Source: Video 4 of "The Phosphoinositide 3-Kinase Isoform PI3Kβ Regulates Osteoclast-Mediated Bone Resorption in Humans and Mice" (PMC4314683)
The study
The authors use the PI3Kβ-selective inhibitor TGX221 and PI3Kβ-deficient mice to test what this lipid kinase does in osteoclasts, the large multinucleated bone-resorbing cells, in culture and in bone.

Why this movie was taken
It belongs to the experiments in which the inhibitor is added after mature osteoclasts have formed. Mouse bone marrow myeloid progenitors expressing Lifeact-EGFP (presumably wild-type for PI3Kβ) were cultured with 50 ng/ml M-CSF and 50 ng/ml RANKL. Green is Lifeact-EGFP, which binds filamentous actin. A single field is shown; the paper calls the continuous F-actin band at the periphery of a mature osteoclast the actin ring. The first frame has no treatment label; a later label reads "+ TGX221", presumably marking the time after addition. The related fixed-cell experiment used 50 nM; the dose here is not stated. Frame interval and total duration are not given. Scale bar 10 µm.

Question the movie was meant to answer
Does F-actin organisation in a mature osteoclast change after TGX221 is added, and if so how, where and how soon?

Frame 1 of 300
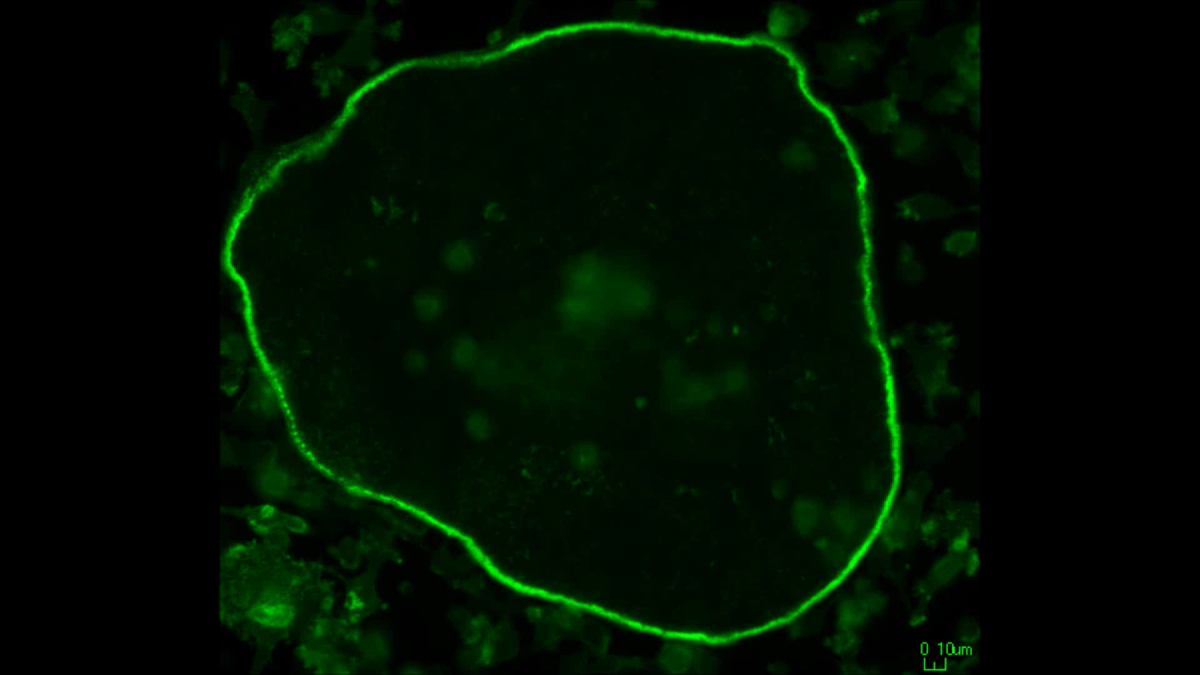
The osteoclast filling this field is a giant cell, roughly 300 µm across, made by fusion of myeloid progenitors under M-CSF and RANKL. Lifeact-EGFP shows where it keeps its filamentous actin: almost all in one closed ring at the cell edge, with only sparse, faint puncta in the interior. That arrangement marks a mature, well-spread cell. In other osteoclast work, such rings are belts of podosomes, short-lived adhesions with an actin core surrounded by looser actin and integrins such as αvβ3. Individual podosomes turn over within minutes, so a belt persists only while assembly matches loss; on bone, the related sealing zone encloses the resorption area.

Here the band resolves into a row of dots along one concave flank, consistent with individual podosome cores, while elsewhere cores are probably packed too tightly to separate. On the opposite shoulder of that side the band is broader and fainter, perhaps a stretch being remodelled. Smaller neighbouring cells, probably unfused precursors, have patchy actin and no comparable ring.

PI3Kβ makes PIP3, a membrane lipid that can link receptor and integrin signals to actin regulators. TGX221 will test whether an established ring needs that activity. This unlabelled frame is presumably the untreated baseline, with the ring intact.

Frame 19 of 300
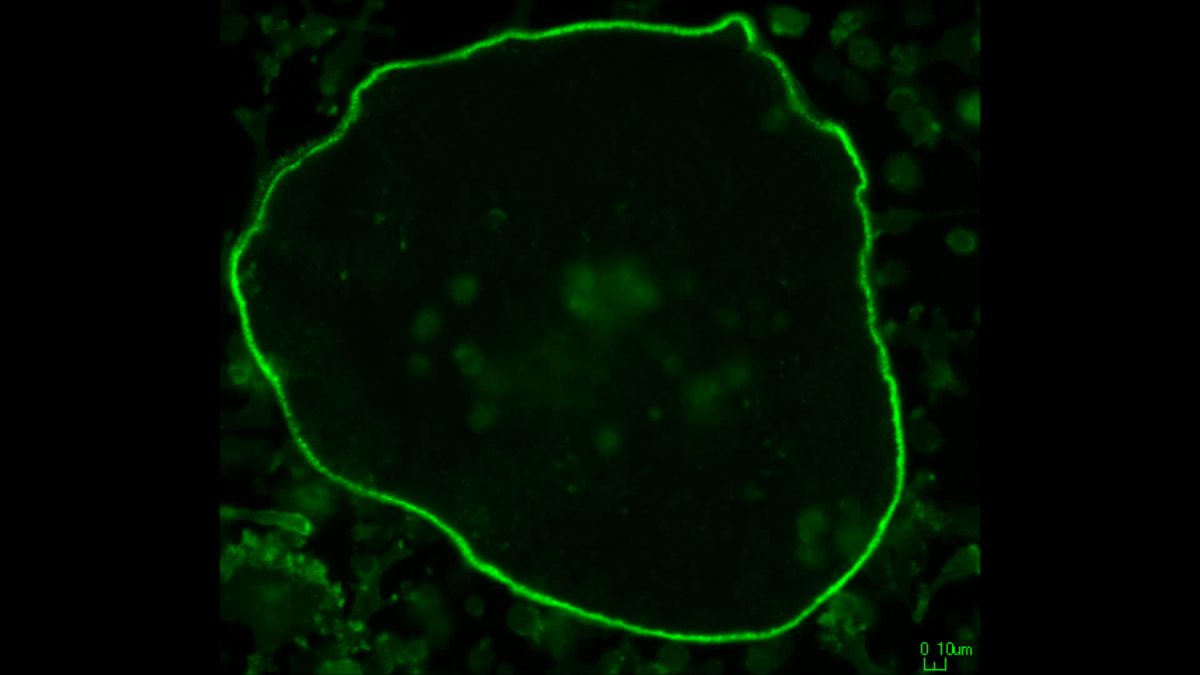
The osteoclast keeps its actin ring closed while remodelling it locally, as expected of a belt that is continually rebuilt. No treatment label has appeared, so this is presumably still baseline. The outline is unchanged through about frame 7, probably a held image rather than cell inactivity; afterwards one upper shoulder bulges outward by a few micrometres, while the opposite corner draws inward by about 10 µm, leaving a small peak beside a wavy flank. Gains and losses at separate sites suggest local shifts in podosome assembly, adhesion and tension rather than whole-cell contraction.

Along the concave flank, the row of probable podosome cores becomes more continuous, and the broad, faint shoulder narrows, supporting the idea that it was being remodelled. Interior puncta thin out, perhaps through disassembly or a slight focus change.

Outside the ring, a large neighbour loses its bright actin patch and gains a clumpy actin border, possibly clustered podosomes. It may be more than a simple unfused precursor.

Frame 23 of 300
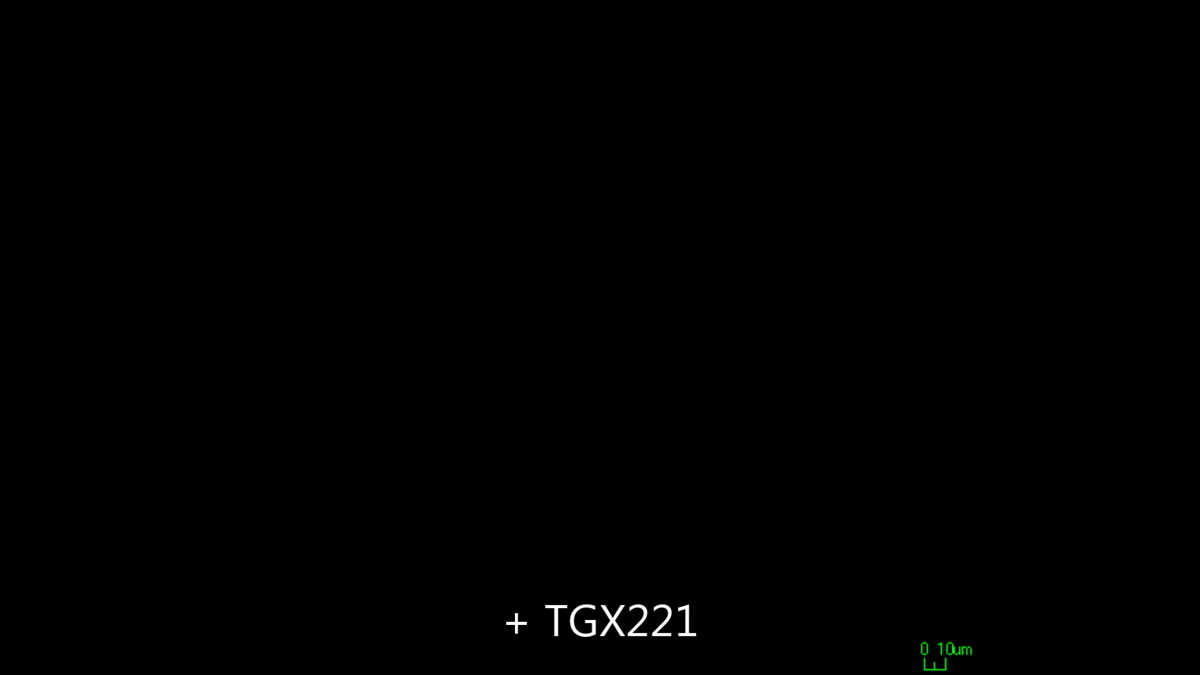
The osteoclast reaches the point of inhibitor addition with its actin ring closed. Frames 19 to 22 hold a single image, so they add no new observation; the last untreated state is the one already described, a continuous podosome belt that still resolves into probable individual cores along one flank. The empty field at frame 23 is an inserted "+ TGX221" card, not loss of Lifeact-EGFP or F-actin, and it does not show how much time passed around the addition. The study's vehicle movie carries a matching "+ vehicle" card at the same frame, so the two can be compared image by image.

TGX221 enters cells and competes with ATP at PI3Kβ. If this isoform supplies much of the PIP3 at the belt, phosphatases such as PTEN and SHIP1 should probably deplete that pool within minutes. Because podosomes are constantly replaced, weaker assembly or anchoring could then show quickly as gaps or inward movement of the belt; other PI3K isoforms might instead sustain it. The local remodelling seen earlier is the baseline that any drug effect must exceed.

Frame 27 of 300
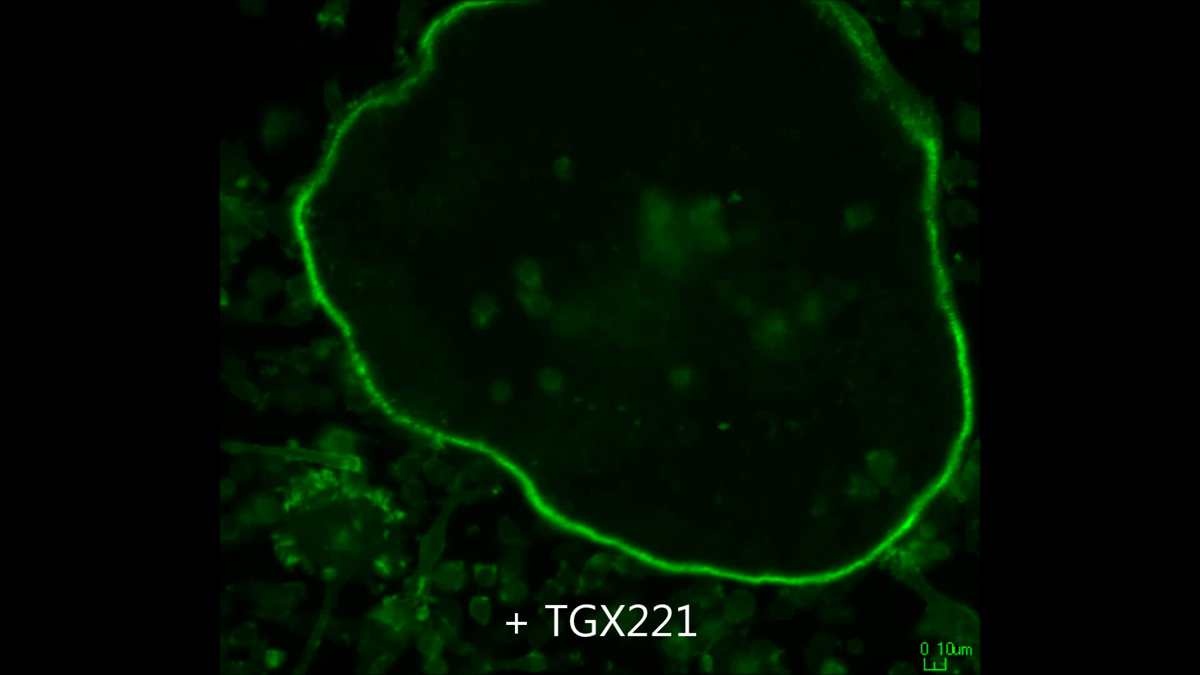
The osteoclast still holds a continuous actin ring around all of its perimeter visible in the first image after the "+ TGX221" card, so the belt has not collapsed by this point. Most of the band is bright and narrow. Along the flank facing the clumpy-bordered neighbour it remains beaded, probably because individual podosome cores are still assembled there. At one upper shoulder the band is broader and grainier, consistent with podosomes spread over several rows, but baseline remodelling looked similar, so this is not yet a drug effect.

The top of the ring lies beyond the field here, so "closed" applies only to the visible part. The faint, rounded bodies about 10 µm wide over the interior are probably small cells or thicker regions out of focus, not podosomes.

With an unknown delay after addition, the intact ring could mean that PIP3 has not yet fallen, that existing podosomes outlast its loss, or that other PI3K isoforms compensate.

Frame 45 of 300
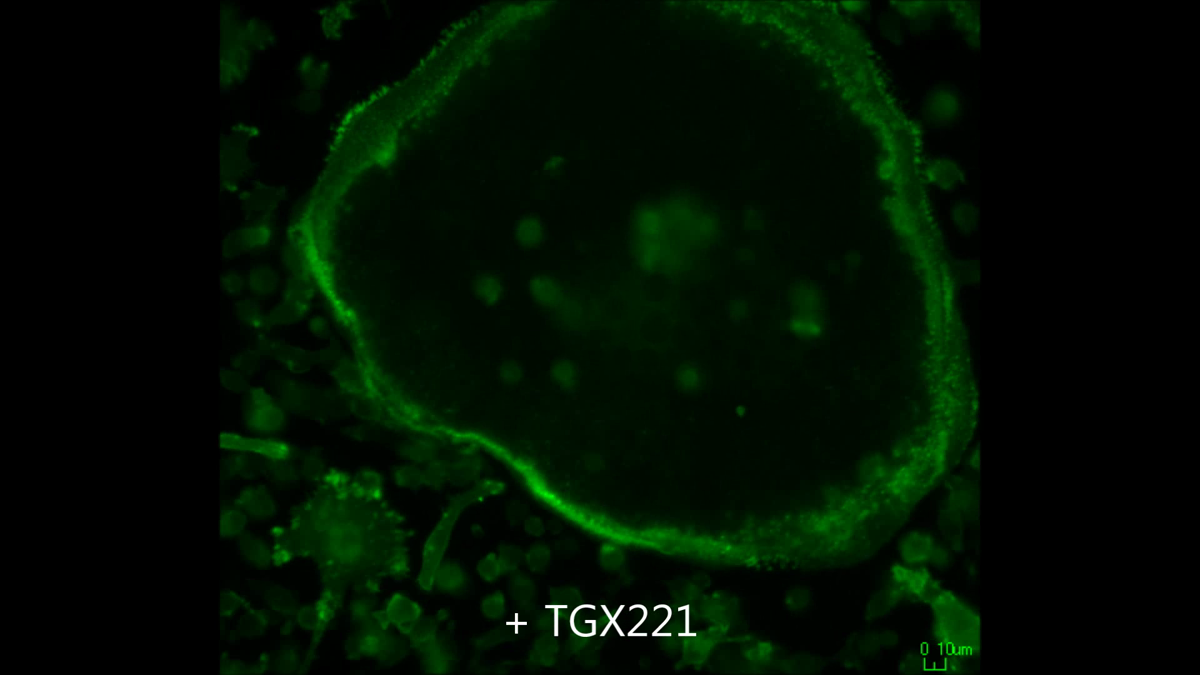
The osteoclast is loosening its compact podosome belt into a wide, granular band while its outer edge stays largely in place. Loosening begins by frame 30 along the lower arc and upper shoulders, then spreads around most of the visible perimeter by frame 45; the concave flank stays tightest. Lifeact-EGFP now marks scattered probable podosome cores across roughly 20–30 µm in the widest stretches, and the inner margin of the band moves inward while puncta dot the cell edge. The cell is therefore not simply retracting: belt actin is spreading relative to the membrane.

This exceeds the local baseline remodelling and fits a need for PI3Kβ in keeping podosomes packed at the periphery. Lower PIP3 probably weakens their anchoring or positioning before blocking core assembly, since discrete cores persist. Defocus alone would not leave such sharp puncta. A response to the addition itself is unlikely: in the study's vehicle movie the osteoclast keeps a narrow, continuous ring over the same stretch of frames. The clumpy-bordered neighbour also reorganises its edge actin into smaller clusters, although it was already remodelling before treatment.

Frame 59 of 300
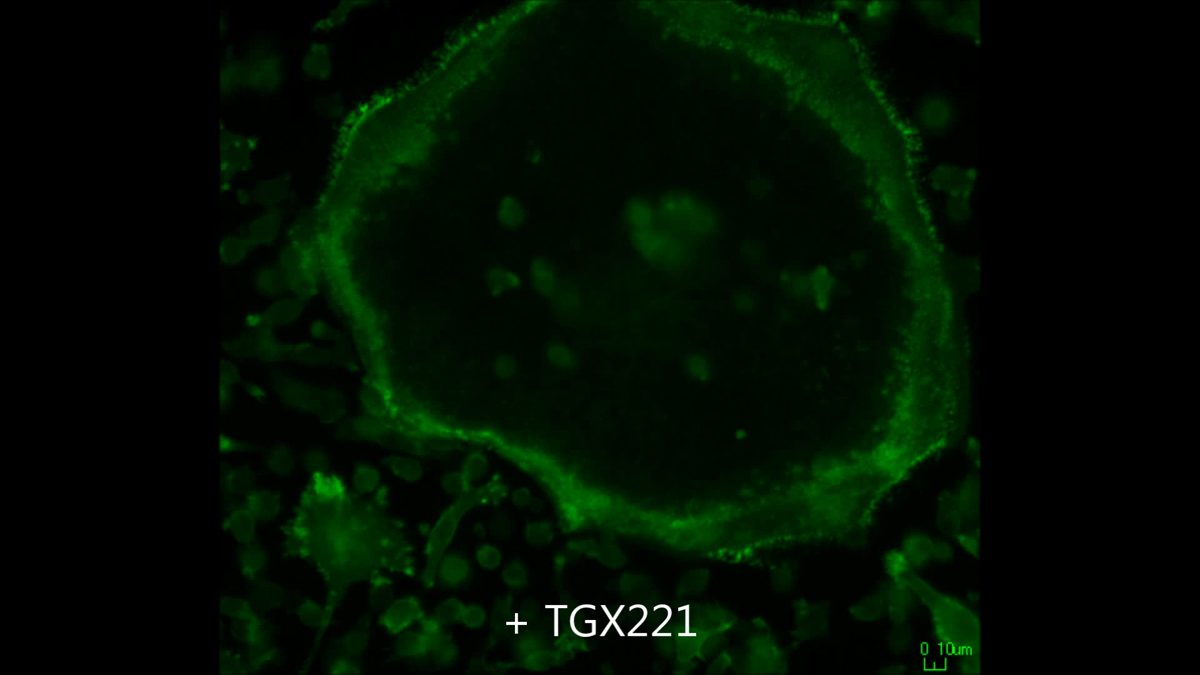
The osteoclast now loses the last compact stretch of its podosome belt, and its edge starts to give way in places. The concave flank stays bright and tight until about frame 54, then loosens by frames 57–59, so nearly the whole visible belt has become a broad, hazy band. F-actin separates into two zones over much of the perimeter: a fine row of puncta at the membrane and a diffuse inner band, with dim cytoplasm between them.

The lower corner draws inward by roughly 20 µm, leaving a scalloped margin lined with puncta. That shape suggests cortical tension pulling the membrane in between surviving adhesions; the puncta could be residual podosome cores or other edge adhesions. Local retraction has therefore joined the belt spreading noted earlier.

Falling PIP3 probably weakens the links that hold podosomes together before it abolishes actin assembly. The clumpy-bordered neighbour gathers actin into one bright edge patch, so bleaching alone does not explain the ring's dimming.

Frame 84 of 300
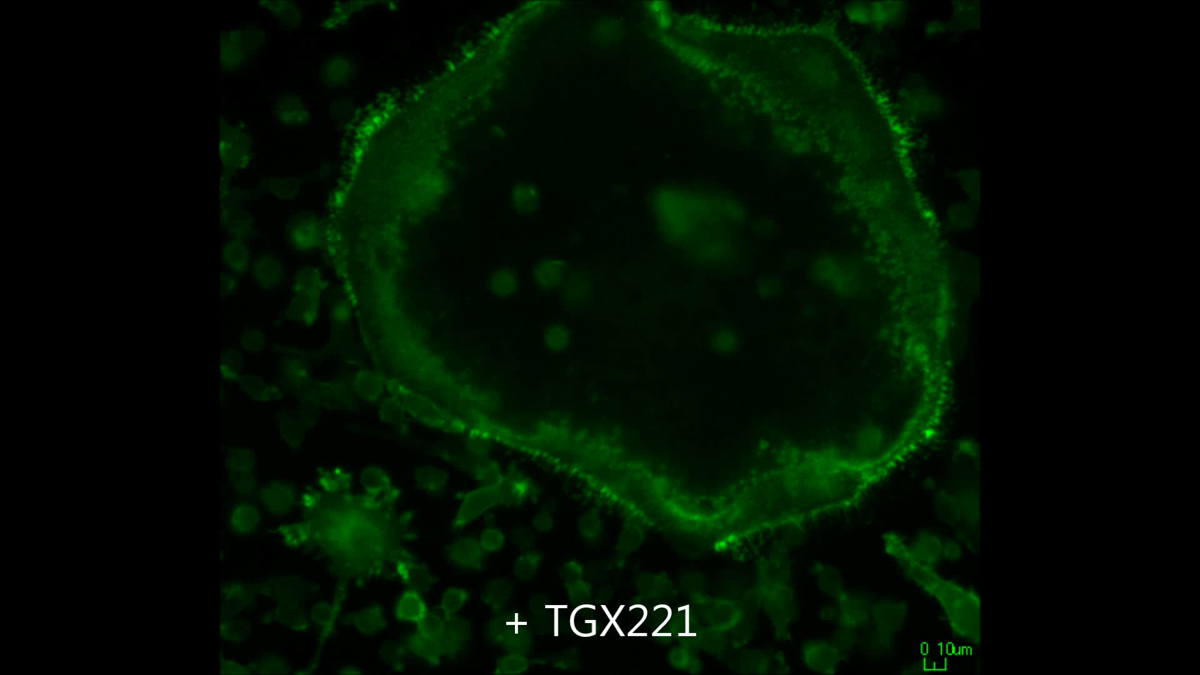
The osteoclast now carries most of its remaining belt actin inward while its membrane stays anchored by a separate row of edge puncta. This two-zone split reaches the formerly compact concave flank: short spikes appear at its edge from about frame 67 and form a long row by frame 84, while the hazy band behind them broadens inward. At the upper shoulder facing away from that flank, the two zones are tens of micrometres apart, and the inner band breaks into discrete granules, probably podosome cores still assembling but no longer packed together.

The loss is not uniform. Along the margin beside the lower corner, the broad band of frames 59–66 condenses again from about frame 73 into a bright strand roughly 10–13 µm wide, just inside the edge puncta. Actin can therefore still be gathered locally, although no closed belt returns.

The spikes run roughly perpendicular to the edge, so they may be elongated adhesions or retraction fibres rather than podosomes. The flank straightens and the lower end narrows to a blunt point, suggesting tension between surviving attachments; overall spread area falls only modestly. The neighbour's single patch disperses into several clusters.

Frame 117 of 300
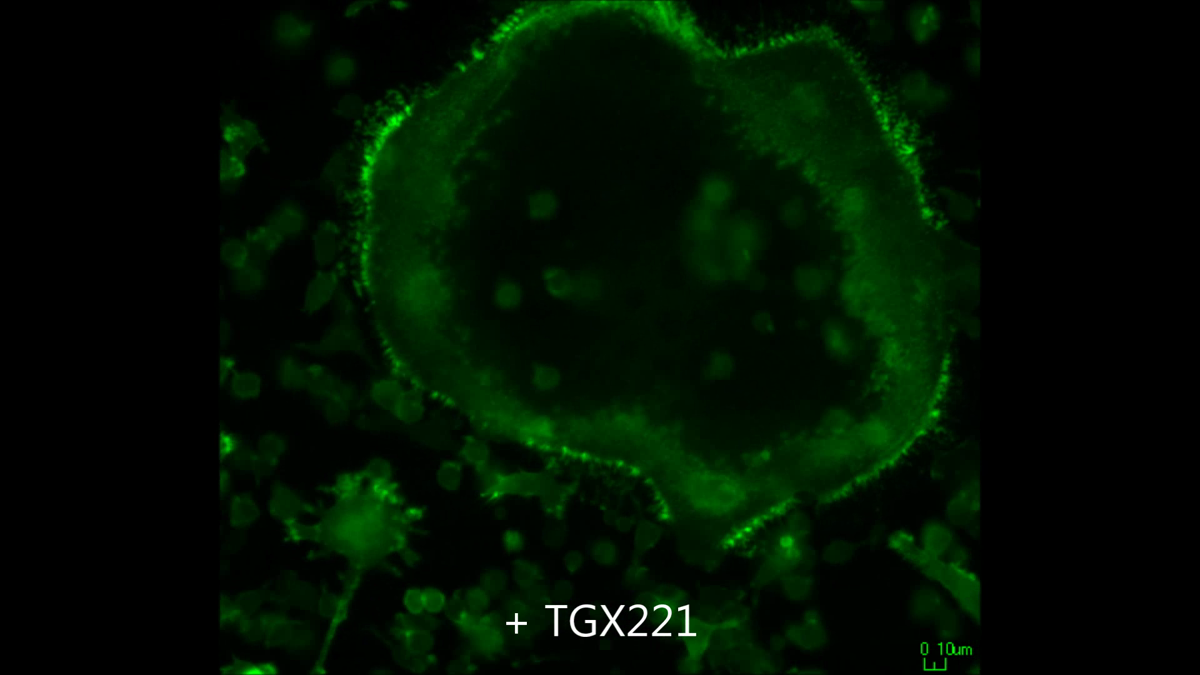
The osteoclast is now retracting as well as losing belt organisation. The margin away from the lower corner draws in gradually by about 10–15 µm, the top edge comes back into view, and from about frame 106 the flank facing the clumpy-bordered neighbour bows inward between attachments. Edge puncta persist but leave gaps at the lower corner and along the opposite side, so anchorage has probably become patchy while cortical tension pulls the cell in.

The granular inner band turns mostly into smooth haze and widens over the dark centre. That fits loss of podosome cores, but retracting cytoplasm would also thicken and carry unbound Lifeact-EGFP, so haze alone is not proof of F-actin. The strand that re-condensed beside the lower corner is tightest around frames 91–102 and disperses by about frame 113, so local re-packing occurs but is not maintained.

The neighbour becomes compact and spiky while its tail thickens, so retraction may not be unique to belt-bearing cells.

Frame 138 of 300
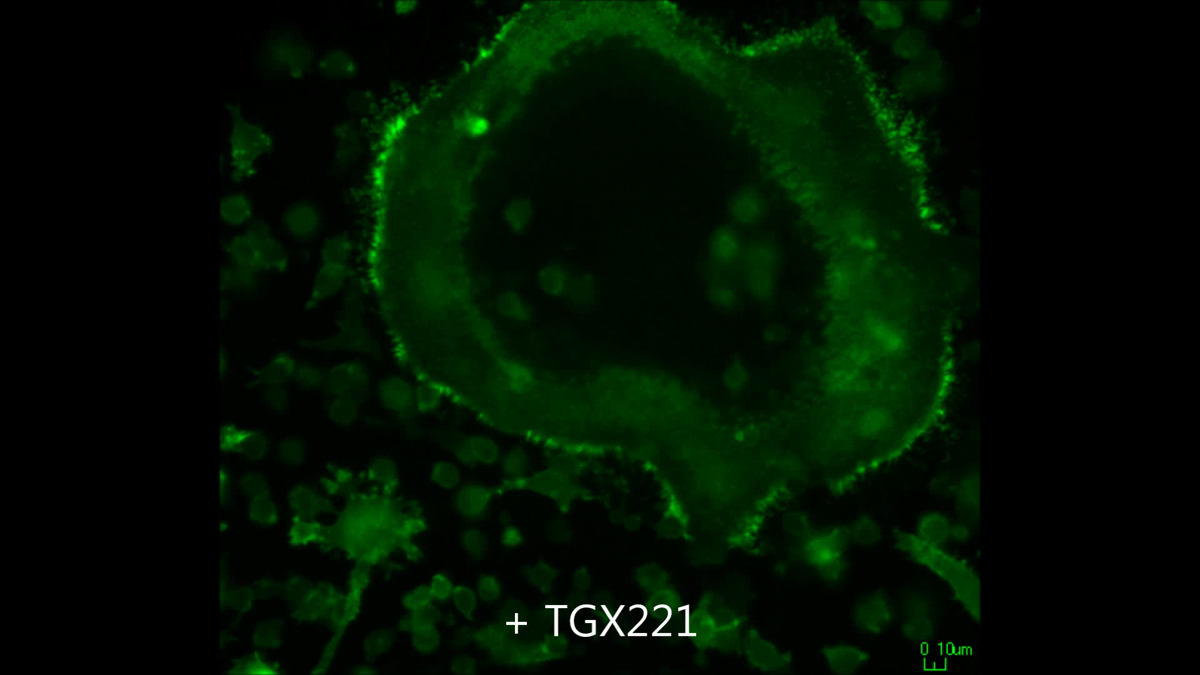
The osteoclast keeps retracting slowly while its F-actin shifts further from a belt toward a broad, diffuse collar. The flank facing the neighbour comes in only a few micrometres, but the collar's inner margin advances by roughly 10–20 µm in places, so the dark centre shrinks faster than the cell. Fine granules and streaks persist along the inner margin opposite that flank, so some actin assembly probably continues; the smoother haze elsewhere could be thicker cytoplasm.

Adhesion to the dish looks increasingly uneven. Puncta become sparser along the lower edge, and the unanchored notch beside the lower corner widens, with the corner held between two short punctate rows. The upper shoulder stays densely studded, and bristles outside the edge there are consistent with retraction fibres. A thin strand on the collar's inner margin from about frame 127 may be a membrane fold or actin bundle; the bright spot at frame 138 is too new to interpret.

The compact neighbour shifts actin from its leading patch to side lobes without rounding up, so it remains dynamic.

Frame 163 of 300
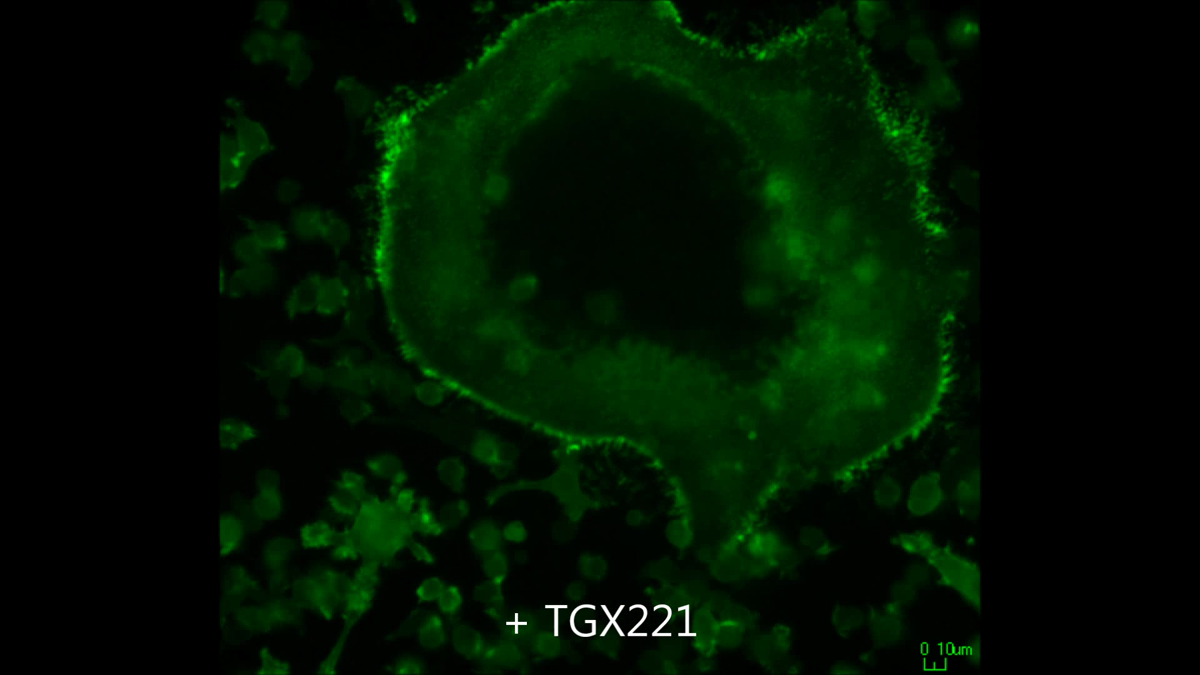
The osteoclast pulls its actin collar inward faster than its outer edge, so the dark centre keeps shrinking, by roughly 25 µm across. The inner margin advances most on the side away from the compact neighbour and toward the lower corner, where patchy haze fills in. Thickening cytoplasm and scattered F-actin could both contribute. Near the top, a thin arc appears along the inner margin from about frame 155. It may be bundled actin or a fold, and it does not rebuild the peripheral belt. The spot at frame 138 fades within about ten frames, so it was transient.

The unanchored notch beside the lower corner deepens into a smooth arch, with bristles left outside that are probably retraction fibres. The margin no longer behaves as one unit. On the flank facing the neighbour it still creeps inward, but on the shoulder farthest from that neighbour it pushes outward by a few micrometres while its row of puncta thickens, so adhesion is being added there as well as held.

The neighbour gathers actin into several rounded lobes around its body, so it can still reorganise actin after addition.

